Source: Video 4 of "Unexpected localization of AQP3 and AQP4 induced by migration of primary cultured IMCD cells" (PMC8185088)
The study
The authors culture inner medullary collecting duct (IMCD) cells from female Wistar rats at 300 or 600 mosmol/kg, scratch the cell layer, and study how osmolality and the water channels AQP2-4 relate to migration.

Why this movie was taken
It belongs to the wound healing assays. Cells on collagen IV were scratched with a 20 µl pipette tip, washed, and filmed in HEPES-buffered medium without serum. The scratch runs parallel to the upper and lower image borders, with cell layers above and below. Single greyscale transmitted-light view; no fluorescent marker. Images every 5 min for 15 h (181 frames fit this). No scale bar or clock in the frames. There were four conditions: constant 300, constant 600, acute change from 300 to 600, and acute change from 600 to 300 mosmol/kg. The file is not labelled; by order it may be 600 to 300, but this is unsure.

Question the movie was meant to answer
What do the cells at the two wound borders do during the 15 h after scratching, under the given osmotic condition?

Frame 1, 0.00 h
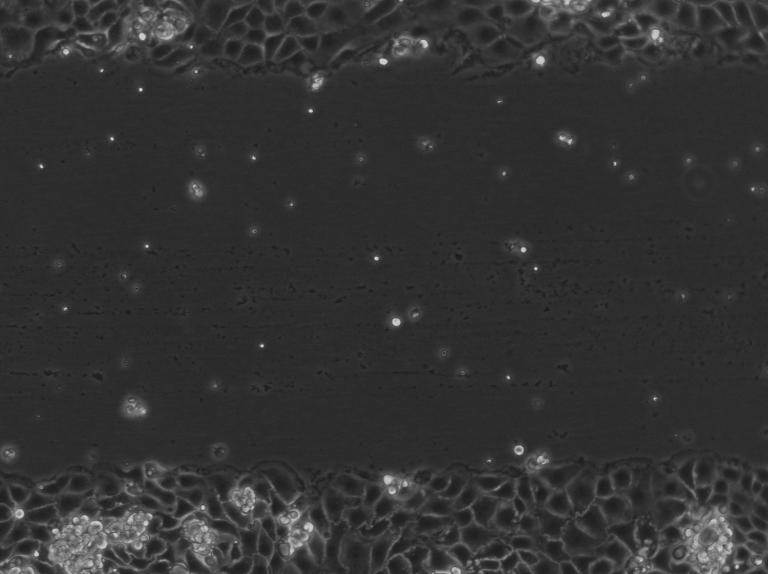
These inner medullary collecting duct cells form a confluent epithelium on collagen IV, a basement-membrane collagen that they grip through integrins. In the kidney this epithelium borders one of the body's saltiest tissues, and vasopressin-regulated AQP2 at the apical side, with AQP3 and AQP4 basolaterally, lets water cross it. Scratching removes neighbours, and in other epithelia the freed edge cells respond by pushing out actin-driven, Rac-dependent lamellipodia and pulling followers along through cadherin junctions. The assay asks how well these cells do this under a given osmotic condition. If it changed acutely, water would also cross the membranes and alter cell volume, but this frame cannot tell us which condition applies.

Right now the layer is wounded and closure has not begun. Both sheets keep tightly packed, polygonal cells with phase-bright boundaries, so cohesion survived the scratch. Clusters of rounded, refractile cells sit on the sheets, probably dying or poorly attached cells, though viability is untested. The gap holds no spread cells, only scattered rounded cells or fragments and faint streaks along the scratch, perhaps residue left by the tip. One border is ragged, with torn-looking cell remnants; the other has a thin, gently arched rim, possibly early lamellae, but one frame cannot show protrusion.

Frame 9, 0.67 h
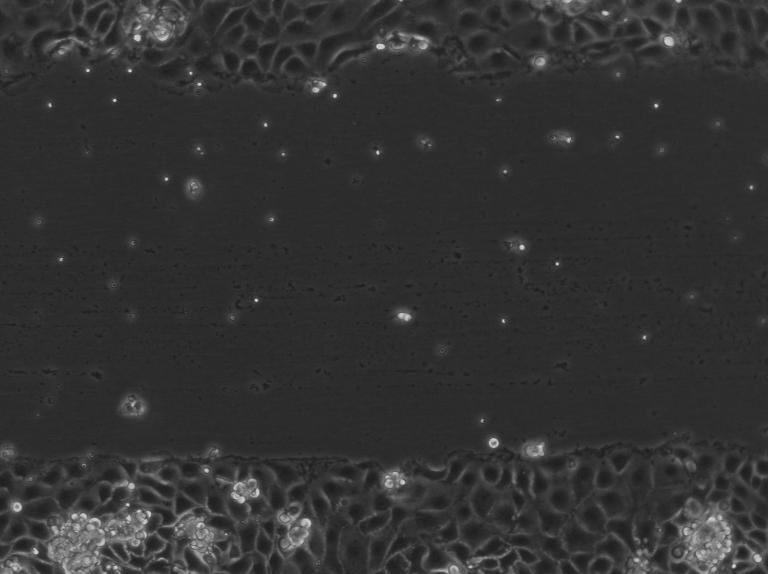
Both sheets have begun to close the wound, advancing together rather than releasing single cells. The lower border and part of the upper border have moved roughly half a cell width into the gap, while the scratch streaks stay in place, so the epithelium has moved over its substrate. The thin rim noted earlier now looks like true lamellae, probably built by Rac- and Arp2/3-driven actin polymerization gripping collagen through integrins. In the lower sheet the first row moves about a third of a cell width while cells four rows back hardly move, so this early closure is stretching of the front rows and needs no division. In the upper sheet the first and second rows move alike.

Advance is uneven. One stretch of the lower border moves mostly in the first quarter hour, then straightens along a thin line and slows, perhaps at a groove or collagen edge left by the tip; its neighbours push on. A bay in the upper border lags, with elongated cells along its curve, possibly under actomyosin tension.

Cells near the lower edge look rounder, with softer boundaries. The scratch marks beside them stay sharp, so a focus shift is unlikely; flattening or swelling could each explain it, so it does not identify the osmotic condition.

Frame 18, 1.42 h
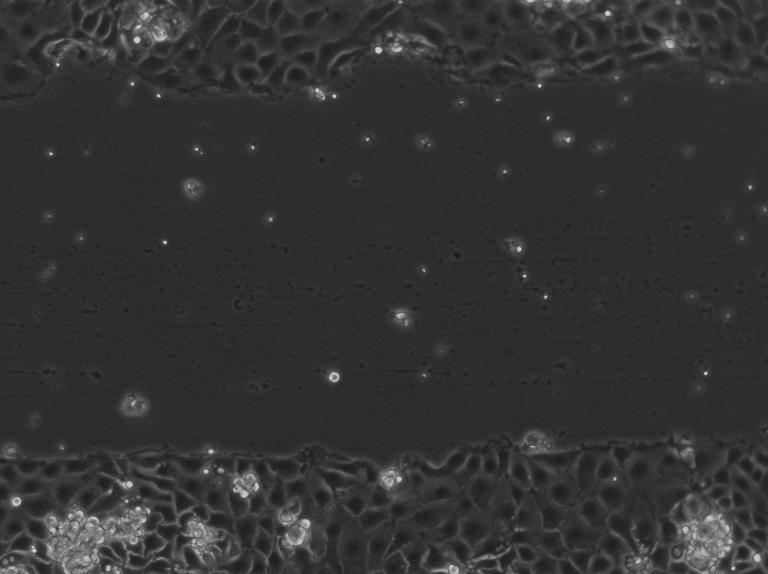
Both epithelia keep closing the gap as intact sheets, and the upper one now leads: its advancing stretches gain about half a cell width or more, while most of the lower border gains only about a fifth. The first two rows of the upper sheet move almost together, so it advances by sliding as a sheet, with cells behind the edge either pulled along or crawling themselves. Its cells advance on either side of the central bay while the apex barely moves, so the bay deepens. Probably cells there lack a strong lamella, or an actomyosin cable holds the curve without yet shortening it.

Along the lower border, the straightened stretch still hardly advances, except where a granular bulge pushes past its line from about 1.2 h. This may be ruffling or blebbing membrane, or torn remnants carried forward by cells beneath. Beside the neighbouring notch, several edge cells lie with their long axes toward the gap, as expected if front-rear polarity is developing and adhesions transmit pull from cell to cell.

No isolated cell is helping to fill the wound. The attached rounded cells have not spread, and one smooth, round cell drifts far faster than the borders, in fits and starts and without protrusions, so it is probably loose and carried by the medium.

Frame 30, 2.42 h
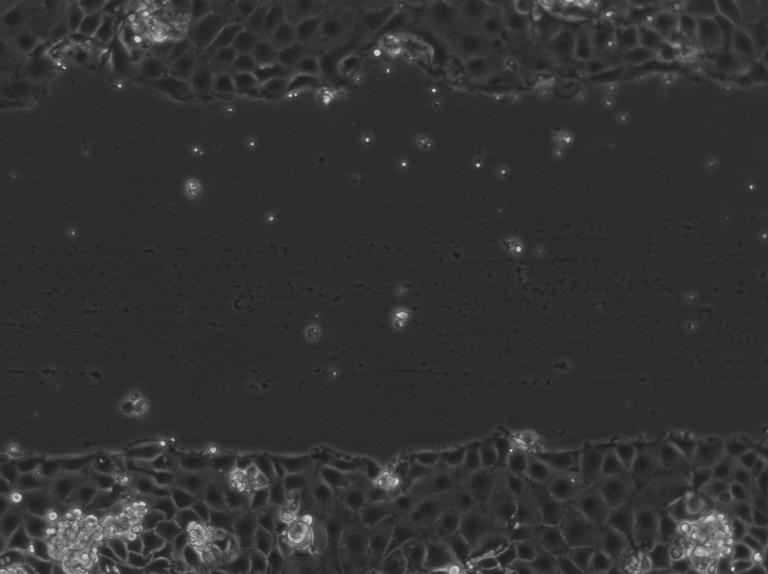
The upper epithelium keeps the lead, its border moving about a third of a cell width in the hour, roughly twice as far as the lower one; its central bay persists. The lower epithelium is meanwhile smoothing its edge as it advances. Cells in the concave notch catch up with their neighbours, and by about 2 h the scalloped margin has become a continuous slope. Local lamellipodial spreading is the likely cause, perhaps helped by actomyosin tension along the curve. Beyond the notch, the border gains only about a third of a cell width or less.

The straightened stretch is still slow, but an elongated edge cell bulges past its line from about 1.75 h, so whatever holds this margin is not an absolute barrier. The granular bulge barely advances, which weakens the idea that it marks vigorous protrusion.

One rounded cluster on the lower sheet becomes broader and less refractile between about 1.75 and 2.25 h; swelling, blebbing or partial spreading could each do this. The smooth round cell stays put until 2.33 h, then is gone from its place at 2.42 h. A dull, granular body nearby may be that cell after moving and losing membrane integrity, or another floating cell.

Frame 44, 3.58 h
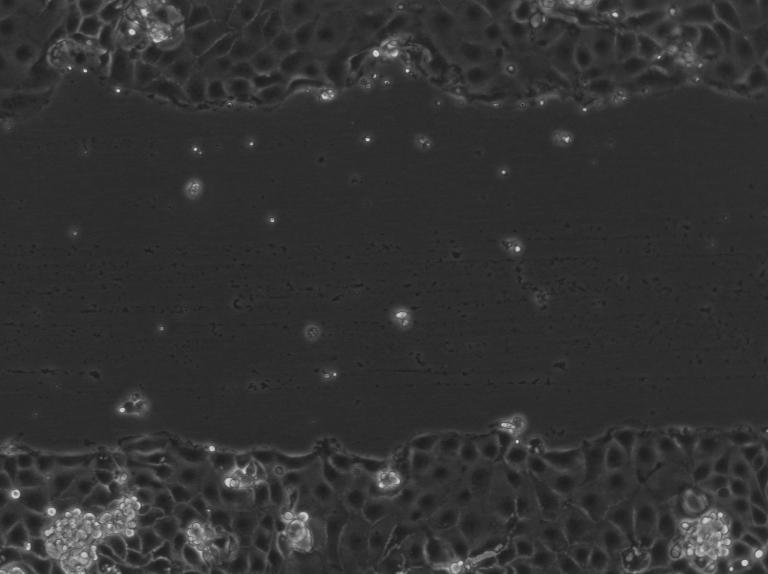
Both epithelia keep closing the wound as continuous sheets, but neighbouring groups of edge cells now advance at clearly different rates. In the lower sheet, the group just beyond the notch gains about half a cell width or more, turning the recent slope into a blunt step beside cells that barely move. The edge smoothing noted earlier was therefore transient. Stronger lamellipodial traction, coupled between cells by cadherin junctions, probably advances this group, while laggards may grip poorly or be held by actomyosin tension.

The granular body rides forward to the front and slightly sideways while the adjoining margin stays recessed, favouring remnants carried by moving cells over active ruffling, though neither is proven. Along the slow stretch, the elongated edge cell extends a thin margin sideways along the wound late in the interval.

The upper sheet also advances on both sides of its persistent central bay. Rounded bodies attached in the gap remain unspread, so closure still comes only from the borders.

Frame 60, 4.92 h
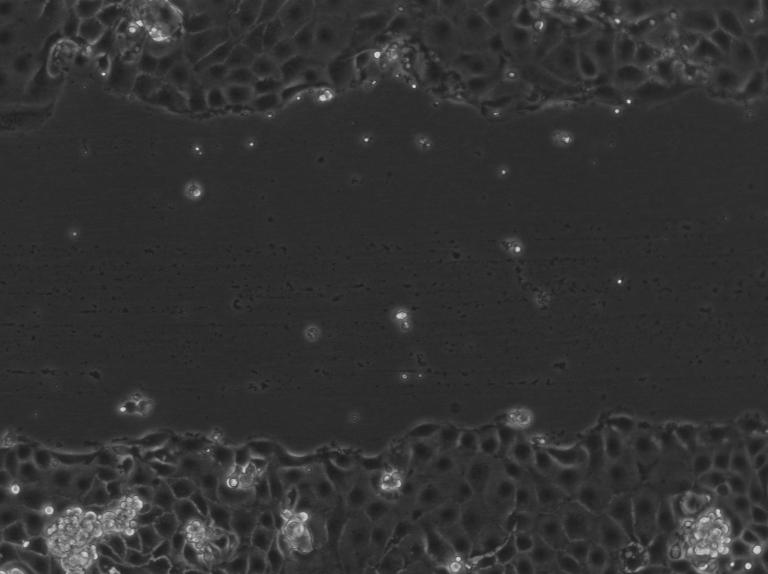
Both epithelia keep narrowing the wound as intact sheets, and the previously held stretch of the lower border now joins in. Its cells advance about a third of a cell width, so any groove or matrix edge probably slowed them without blocking them. Thin marginal extensions continue to spread along the wound, consistent with lamellipodia finding new integrin attachments. The granular bulge flattens and broadens against the advancing margin, which fits remnants being carried or overtaken better than ruffling.

The group beyond the notch also advances, so the blunt step persists. Its granular body stays at the front but becomes rounder, while the neighbouring recess remains. On the far side of that recess, a leading edge cell pushes out furthest of all, by more than half a cell width, and starts a second peak. In the upper sheet, a broad, flat lobe at one end gains roughly half a cell width; the central bay still lies behind, but its apex begins to move.

In the gap, a pair of small bodies drifts along the wound and separates without protrusions, so they are probably loose. A rounded body nearby splits into bright and granular parts, perhaps fragmenting as it dies, although division is not excluded. Neither contributes to closure.

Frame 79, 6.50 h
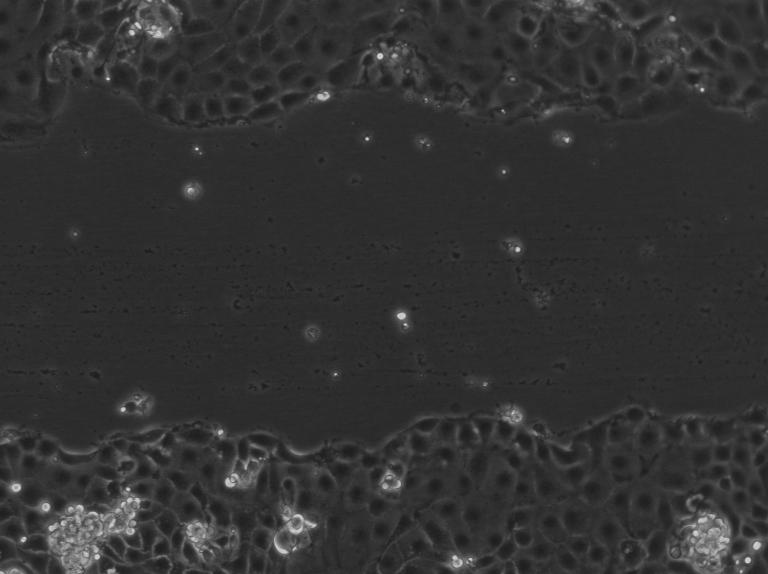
Both epithelia keep closing the wound as intact sheets, the upper again faster: its broad lobes gain up to about half a cell width, the lower border roughly a third or less. The central upper bay keeps filling, now about as fast as the lobes, and its pointed apex becomes a shallower curve. Any tension there has therefore not prevented advance, and lamellae probably now reach across it.

In the lower sheet, the floor of the recess barely moves while cells beside it extend, so the blunt step becomes a nearly straight slope with a thin, smooth margin, as expected if actomyosin tension spans neighbouring cells. The once-straight stretch is now scalloped, short concave arcs alternating with leading cells.

The granular body stays nearly still and loses refractility as the margin catches up, supporting passive remnants. Late in the interval, a cluster on the lower sheet develops large, bright-rimmed spheres, probably blebbing or swelling in dying cells. The two-part body in the gap remains unspread, which weakens division as its explanation.

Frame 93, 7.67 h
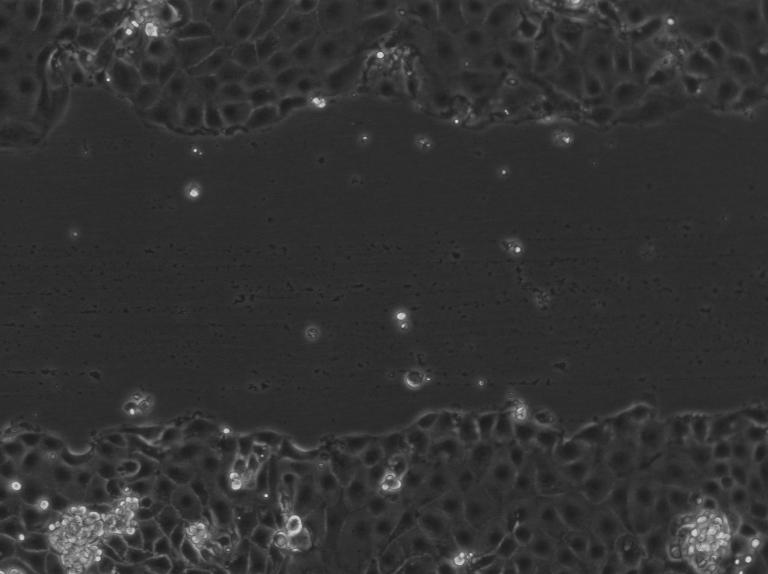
Both epithelia keep closing the wound as intact sheets, but somewhat more slowly than before, with most leading stretches gaining about a quarter to a third of a cell width. The upper lobes creep forward together, and their lamellae probably set the pace while cadherin junctions keep the cells behind in line. The central bay keeps up with them: cell bodies now lie where the gap was, and its smooth rim gains about a third of a cell width, so the late start there was a delay and not a block. In the lower sheet, the sloping margin extends slightly into the wound, while the small concave arcs persist, consistent with tension between leading cells.

A smooth, bright-rimmed sphere appears over the lower sheet at 6.67 h, rests beside a cluster from 6.92 to 7.25 h, then lies in the gap by 7.42 h. It crosses several cell widths without spreading, so it is probably a loose dying cell or shed bleb moved by the medium, not a cell leaving the sheet. It may come from the swollen cluster nearby, whose largest sphere is no longer evident, but its release was not seen.

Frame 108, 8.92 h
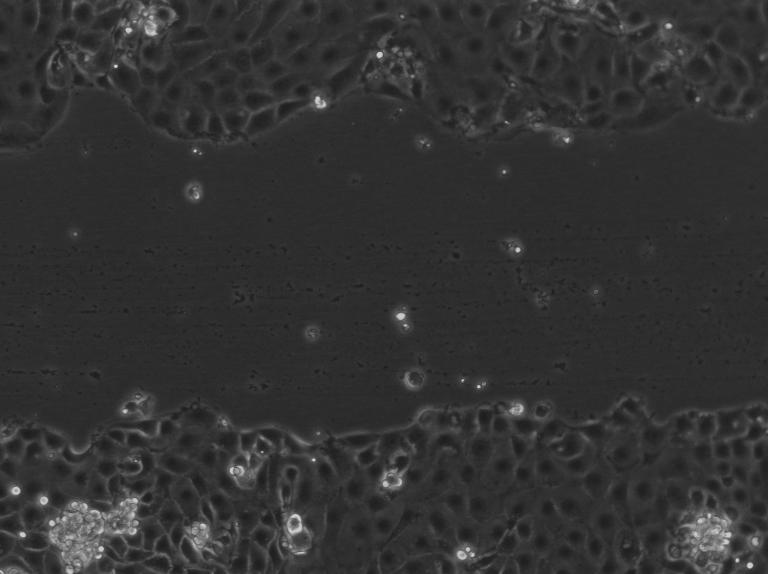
Both epithelia keep closing the wound as intact sheets, but the pace stays low: most leading stretches gain about a quarter of a cell width or less, and the gap is still many cells wide. If this rate holds, closure by 15 h is unlikely. The lower sheet now moves differently: cells three to four rows back advance as fast as the edge, so the front rows no longer stretch and the band slides as one. Its rear cells may be crawling too; in other epithelia, followers push cryptic lamellipodia beneath the cell ahead (PMC8784505).

The lower sheet also evens out its margin. One small concave arc at the start of the slope opens into a shallower line, and cells beside the forward peak fill much of the adjoining recess. Lamellar spreading by flanking cells or shortening of a tensed actomyosin arc could each do this; a deeper arc nearby hardly changes, so tension alone does not ensure filling. The upper lobes creep forward, and the central bay stops filling.

The larger sphere in the gap stays put without spreading and contributes nothing. Another rounded cell loses its bright centre by about 8.3 h and looks granular, but it brightened and dimmed once before, at about 5 to 6 h. Reversible rounding or tilting therefore fits better than membrane failure.

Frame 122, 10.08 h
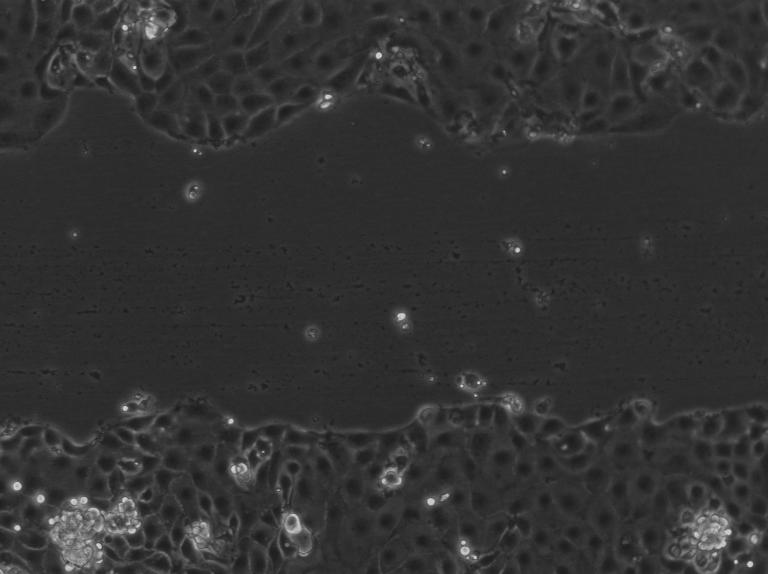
Both epithelia are still closing the wound as intact sheets, but net advance is now slight: the broad upper lobes mostly gain a quarter of a cell width or less, and the central bay hardly moves. Rounded bodies attached in the gap remain unspread.

The lower sheet mostly straightens its edge. Shallow arcs along the slope fill until their cells share a thin, nearly continuous margin, while the neighbouring peak barely advances. Recessed cells spreading faster, or actomyosin tension shortening the arc between leading cells, would each do this. The deepest arc further along, which had hardly moved since the first hour, starts to advance at about 9 h, so whatever held it has given way.

The sphere in the gap stays put until about 9.5 h, then moves along the wound and meets small loose bodies by 9.92 h, becoming granular-looking with them beside or attached. It was therefore only weakly held, and is probably a dying cell or shed bleb. At the upper margin, a bright rounded body that already had two lobes enlarges slightly as they move apart; blebbing or fragmentation is likely, and division less so.

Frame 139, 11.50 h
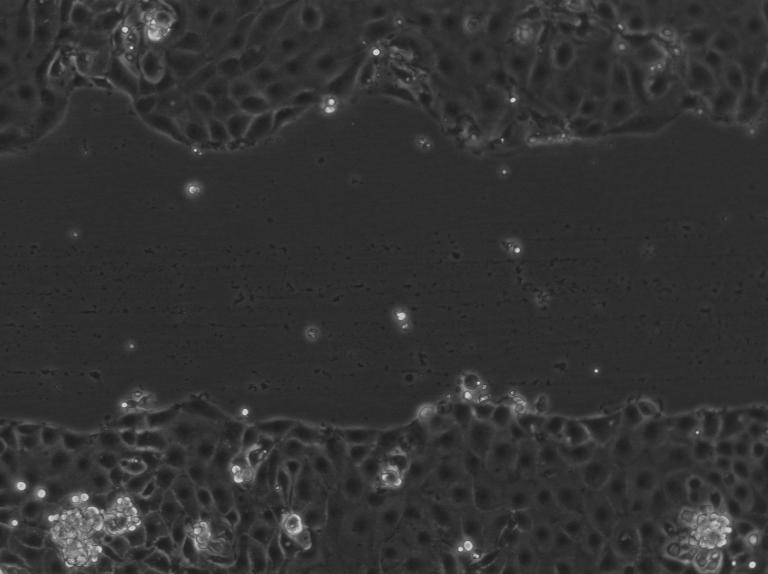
The lower epithelium is mainly evening out its front: recessed edge cells gain ground while the leaders barely advance. Cells in the deep notch near one end move in by more than half a cell width until only a shallow curve remains, and smaller recesses further along also become shallower. In other epithelia, concave edges carry the strongest actomyosin cables and advance faster, while protruding tips, where lamellipodia are favoured, wait for them (PMC4510701). A shortening cable would fit here, although flanking lamellae could also fill the notch and no actin is labelled. Yet curvature is not enough, since this notch stood still for hours and the upper central bay hardly changes. The upper lobes mostly creep forward only slightly, and with the gap still roughly ten cells wide, closure by 15 h now looks out of reach.

A bright, loose pair of bodies crosses several cell widths of the lower sheet within about 45 min and lodges in the granular cluster at its front by 10.83 h. The cells beneath do not move with it, so it is probably carried by the medium. The two-lobed body at the upper margin stays compact and unspread, making division less likely.

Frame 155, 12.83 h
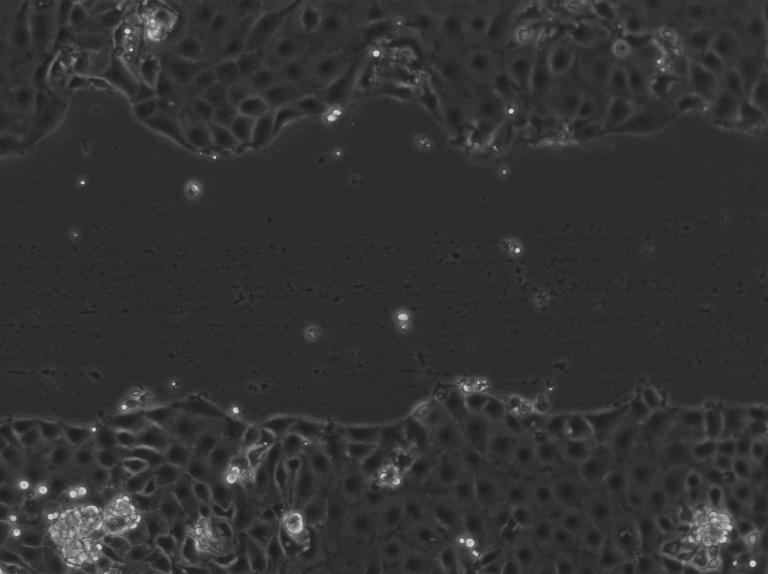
The two epithelia now part ways. The upper sheet is close to a standstill: its lobes gain only a sliver and the central bay holds its shape. The lower sheet still slides forward slowly as a whole, by about a tenth of a cell width per hour, and its leading group advances about half a cell width beneath its granular cluster. Edge cells also push forward further along, at a small pointed bulge, and the former notch keeps moving in by about a third of a cell width. Lamellae are probably pulling at these points, each too local to move the whole sheet.

On the slope beside the leading group, a rounded, bright body flattens into a thin, elongated shape along the margin. A cell respreading into the edge, or remnants covered by neighbours, could each explain this.

A smooth, ring-like body frees itself from the granular cluster by 11.75 h and lies several cell widths away in the gap by 11.92 h. Small loose particles cross the gap in much the same direction, strengthening the view that the medium carries such bodies. It is probably a dying cell or shed bleb, and its loss leaves the margin intact.

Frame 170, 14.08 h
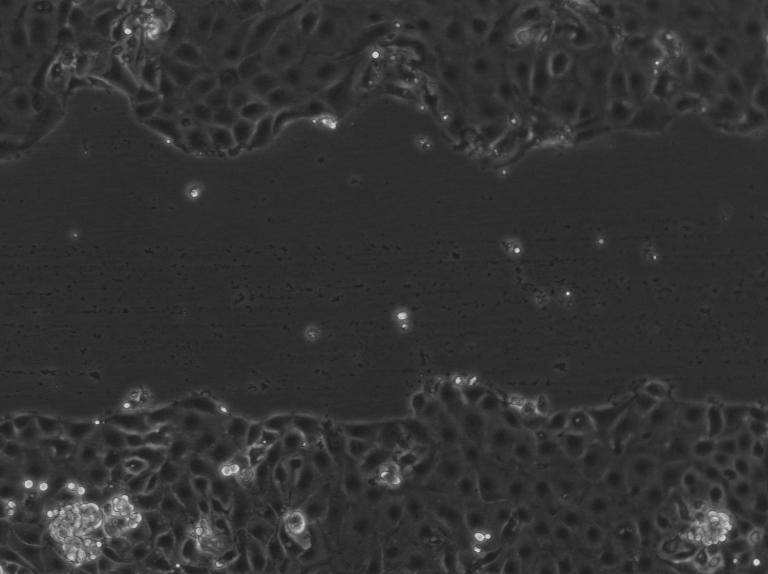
The upper epithelium stays nearly stalled, but the lower sheet keeps sliding forward and surges locally. Its leading group gains perhaps a quarter of a cell width, and the slope beside it moves out by more than half a cell width, turning steep again by about 13.8 h. The cell or body flattened there now forms a blunt corner, so the smooth arc did not last. Any actomyosin tension along it is evidently too weak or too transient to hold a straight edge against local lamellipodial pull. The pointed bulge also advances, by about a third of a cell width. In the upper sheet, only a thin margin beyond the granular lobe past the central bay reaches out, by a third to half a cell width, probably a small lamella, while the bay itself persists.

The two-lobed body at the upper margin flattens along the edge, and a small bright body on the lower margin slides sideways about half a cell width and elongates. Edge membranes probably drag or partly cover such remnants; uptake is possible but not shown.

The gap is still about ten cells wide and no isolated cell spreads in it, so failure to close within 15 h is now almost certain.

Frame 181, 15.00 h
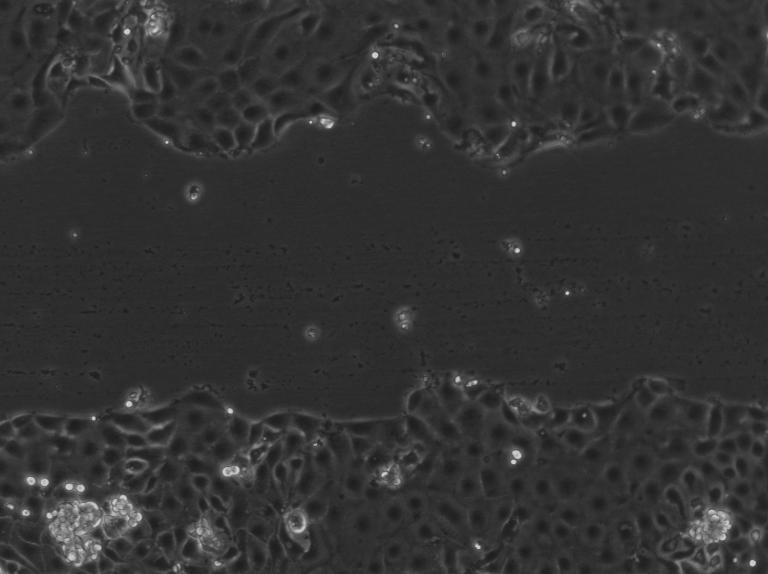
The epithelia end the 15 h with the wound open and about ten cells wide, the upper sheet almost still and the lower one creeping by somewhat under a tenth of a cell width per hour. The blunt corner of the lower leading group shifts slightly sideways along the wound, a cell at the pointed bulge spreads a thin margin past its old edge, probably a small lamella, and the former notch moves in a little further. The upper lobes and central bay largely hold their shape.

On the lower sheet, a bright pair of bodies glides nearly four cell widths toward the wound, mostly after 14.5 h, over cells that stay in place, so it is probably loose. In the gap, two attached bodies lose their bright centres. One has dimmed like this before and regained its brightness, so reversible rounding or tilting fits it better than membrane failure; the other may be dying. Their never spreading argues against productive division.

Closure thus came only from cohesive sheets, with fast early advance fading into slow sliding and local protrusion. Lamellae probably persist while adhesion to neighbours or weak traction limits net advance. Lack of serum or osmotic stress might contribute, but one unlabelled condition cannot separate them.

